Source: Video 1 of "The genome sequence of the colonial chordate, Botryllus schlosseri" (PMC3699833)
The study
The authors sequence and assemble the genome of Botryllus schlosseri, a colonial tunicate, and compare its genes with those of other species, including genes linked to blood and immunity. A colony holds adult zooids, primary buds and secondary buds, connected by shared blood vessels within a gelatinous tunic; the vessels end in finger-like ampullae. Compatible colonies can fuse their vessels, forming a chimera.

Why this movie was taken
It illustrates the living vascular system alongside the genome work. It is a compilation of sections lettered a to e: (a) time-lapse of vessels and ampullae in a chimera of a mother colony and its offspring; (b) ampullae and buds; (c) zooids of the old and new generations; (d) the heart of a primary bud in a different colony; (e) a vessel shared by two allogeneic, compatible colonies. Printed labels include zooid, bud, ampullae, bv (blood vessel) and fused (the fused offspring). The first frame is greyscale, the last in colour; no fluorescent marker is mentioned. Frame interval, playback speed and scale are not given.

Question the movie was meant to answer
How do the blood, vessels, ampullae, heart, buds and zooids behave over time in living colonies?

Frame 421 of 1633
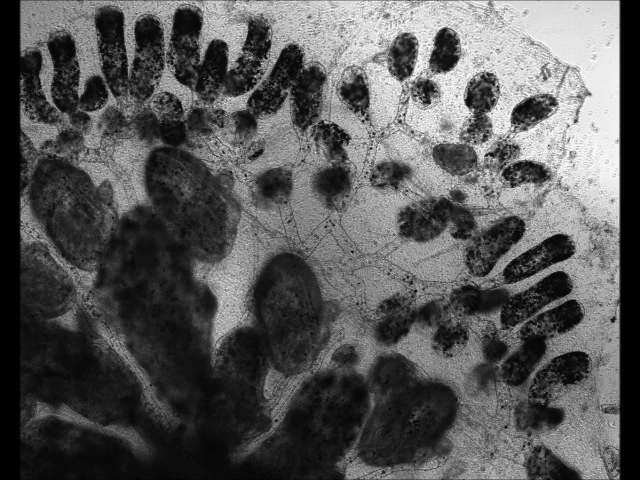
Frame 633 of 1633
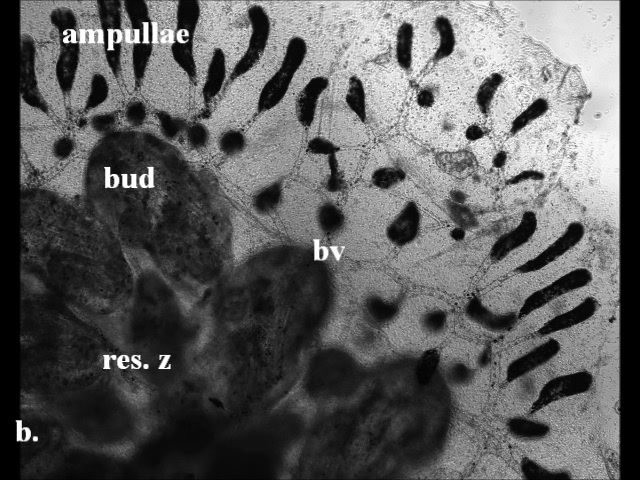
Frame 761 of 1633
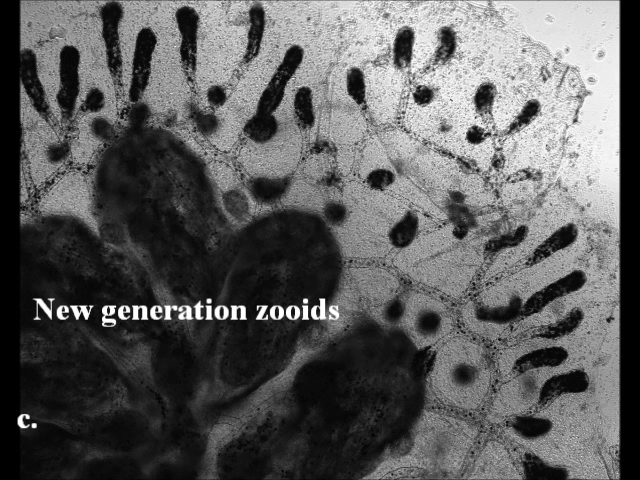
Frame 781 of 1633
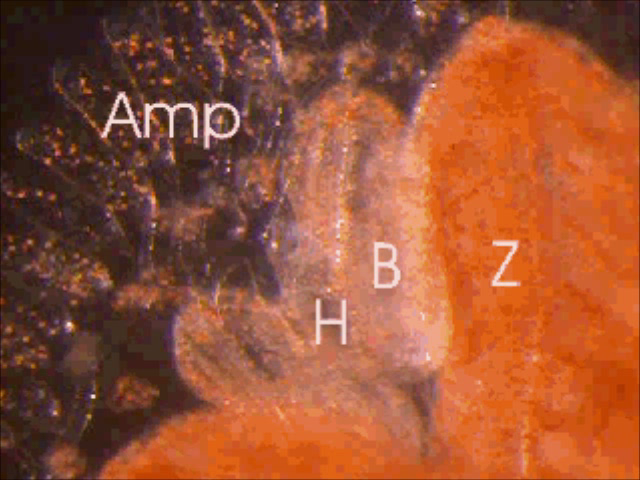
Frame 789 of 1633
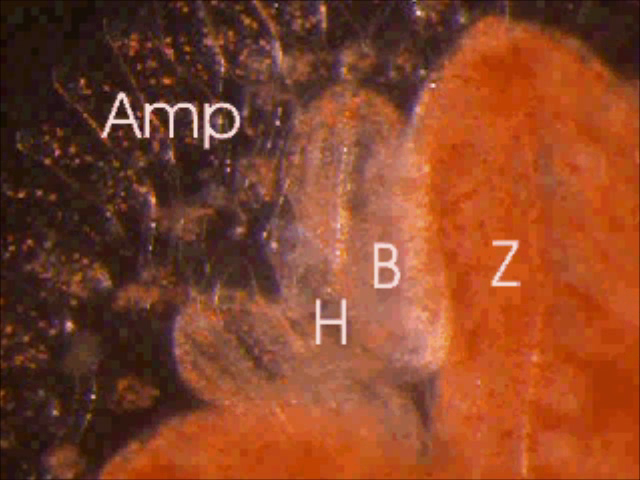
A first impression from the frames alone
The resorbing offspring body works as a counter-chamber to the ampullae, later than the notes recorded. Seen: the body is a swollen, pale, clear-walled sac when the ampullae are slender (513, 633, 700). It is smaller and denser when they are fuller (467, 653). The notes called the alternation unclear as the body shrank, but 633, 653 and 700 still show it in an almost spent body. Inference: blood expelled from ampullae enters the spaces of a dying zooid or bud. The body would then act as a passive elastic reservoir, and repeated flushing could help strip its cells during resorption. An active body contraction driving the ampullae is the alternative.

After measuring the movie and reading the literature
Dying sea-squirt body often swells as ampullae shrink
In one time-lapse of two fused sea-squirt colonies, the dying body of the offspring tends to swell and turn pale when the blind ends of the shared blood vessels narrow (12 of 15 large vessel-end changes), but not every time and no longer once it is almost gone.

The offspring fused to the mother colony is being resorbed in this movie. The first reader saw its body as a swollen pale sac when the ampullae (blind contractile vessel ends) are narrow and as a small dense one when they are fuller, and proposed a passive reservoir. Three tests that this needs are missing and cannot be run here: a tracer, ligation of the vessel, and imaging faster than the pulse.

The movie is a slide show of 77 images up to frame 770. In the one body available, size moves opposite to the ampullae in 22 of 33 steps from 430 to 760 (p=0.04), and 11 of 18 steps from 238 to 418. The tendency is clearer for large ampullar changes, 12 of 15, and up to frame 709, 21 of 28; after that it is 1 of 5. Correlation is -0.44 with the mother's ampullae, a borderline -0.33 with the offspring's own, -0.66 in the early window and -0.46 pooled over 53 images. Without the reader's chosen images the late value falls to -0.26, not significant. At 670 all 14 measured ampullae and the body shrink together.

It is not a focus effect. A fixed object beside the body stays sharp, controlling for it leaves r=-0.48, and a clear wall lifts off a dense core. The body is paler when larger (r=0.71).

The likeliest reading is ordinary hydraulics. All ampullae in both colonies move together, and soft spaces open to the same vessels take up part of the blood. Colony-wide pulsing at about 0.011 Hz in takeover is published (PMC9720745), as is the late vesicle left by a zooid whose heart has stopped (PMC4006837). One of two mother's buds also expands as ampullae shrink (r=-0.55; the other 0.02), so the effect may not be special to a dying body. 'Counter-chamber' is too strong: from 610 to 649 the body's estimated volume change is 4-10% of that of 10-12 ampullae. Active contraction of the body, or a third pump such as the mother's hearts, is not excluded, because the sparse images cannot show what leads. Blood entry is inferred; flushing as an aid to resorption is untested.

The source passages read and Figures 1 and 5 do not report it. Ten searches of open papers found no account of a regressing body filling in antiphase. What remains new is one more example, in one chimera, of a known colony-wide pulse reaching a regressing zooid.

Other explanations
1. Active contraction of the body (heart or body wall) pushes blood into the ampullae, about 15%. For: antiphase fits equally; the heart persists late in regression; 538 is a shrinkage without ampullar filling. Against: alternation goes on when the body is a thin vesicle; its volume change is too small to drive two colonies' ampullae; ampullae swing fully at 658-679 while the body hardly changes. Not excluded.
2. A third pump, such as reversing hearts of the mother or squeezing of the whole tunic, moves both, about 14%. For: colony-wide rhythm, known bidirectional flow. Against: a plain squeeze would shrink both together, as at 658->670 and 730->739 but in a minority of steps. Not excluded.
3. Focus, exposure or outline artefact, about 2%. Against: static neighbour sharp, control-adjusted r=-0.48, hand and automatic outlines agree, optical flow agrees with traced size r=0.84.
4. Chance alignment, about 4%. For: 22 of 33 is only p=0.04, and the reader's chosen images carry much of the late signal. Against: early window and pooled r (p=0.0006).

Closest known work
Nearest: PMC9720745 (opened). Same: ampullae pulsate in synchrony during takeover, that rhythm shows in movements of old zooids, and the tunic is moved passively. Differs: no opposite volume change of a regressing body, no chimera. Left as new: only that one regressing fused body tends to swell as ampullae shrink.
PMC4006837 (opened): zooid shrinks, heart stops, becomes a vesicle; no pulsating volume.
PMC8675491 (opened): blood flow kept up by pumping ampullae in B. schlosseri after surgical removal of zooids; no receiving body.
PMC8398012 (opened): one chimera partner is sometimes resorbed, usually during takeover; cellular, not hydraulic.
PMC2753633 (opened): heart goes on beating during regression to distribute tissue residues.
PMC4173039 (opened): ampullae called contractile.
PMC8060491 and PMC8882763: opened, nothing relevant in the passages searched.

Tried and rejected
Loose connected-component body outline: merged with neighbours. Watershed outline: failed at 460, partly at 370 and 760; 460 dropped, hand ellipses used. First-difference result from that uncorrected outline: opposite in 23 of 34 (offspring ampullae) and 21 of 34 (mother's), superseded by a check. Early analysis 190-418 gave r=-0.01 with outlines leaking over 200,000 px; rejected on the overlay and redone from 238 in bounded boxes. The redone outline still takes in small neighbours in some images. Bud edges by line profile jumped; replaced by optical flow, in which the printed 'bud' label lies over bud 1 in some images. Hand tracing was not blind to the ampullae.

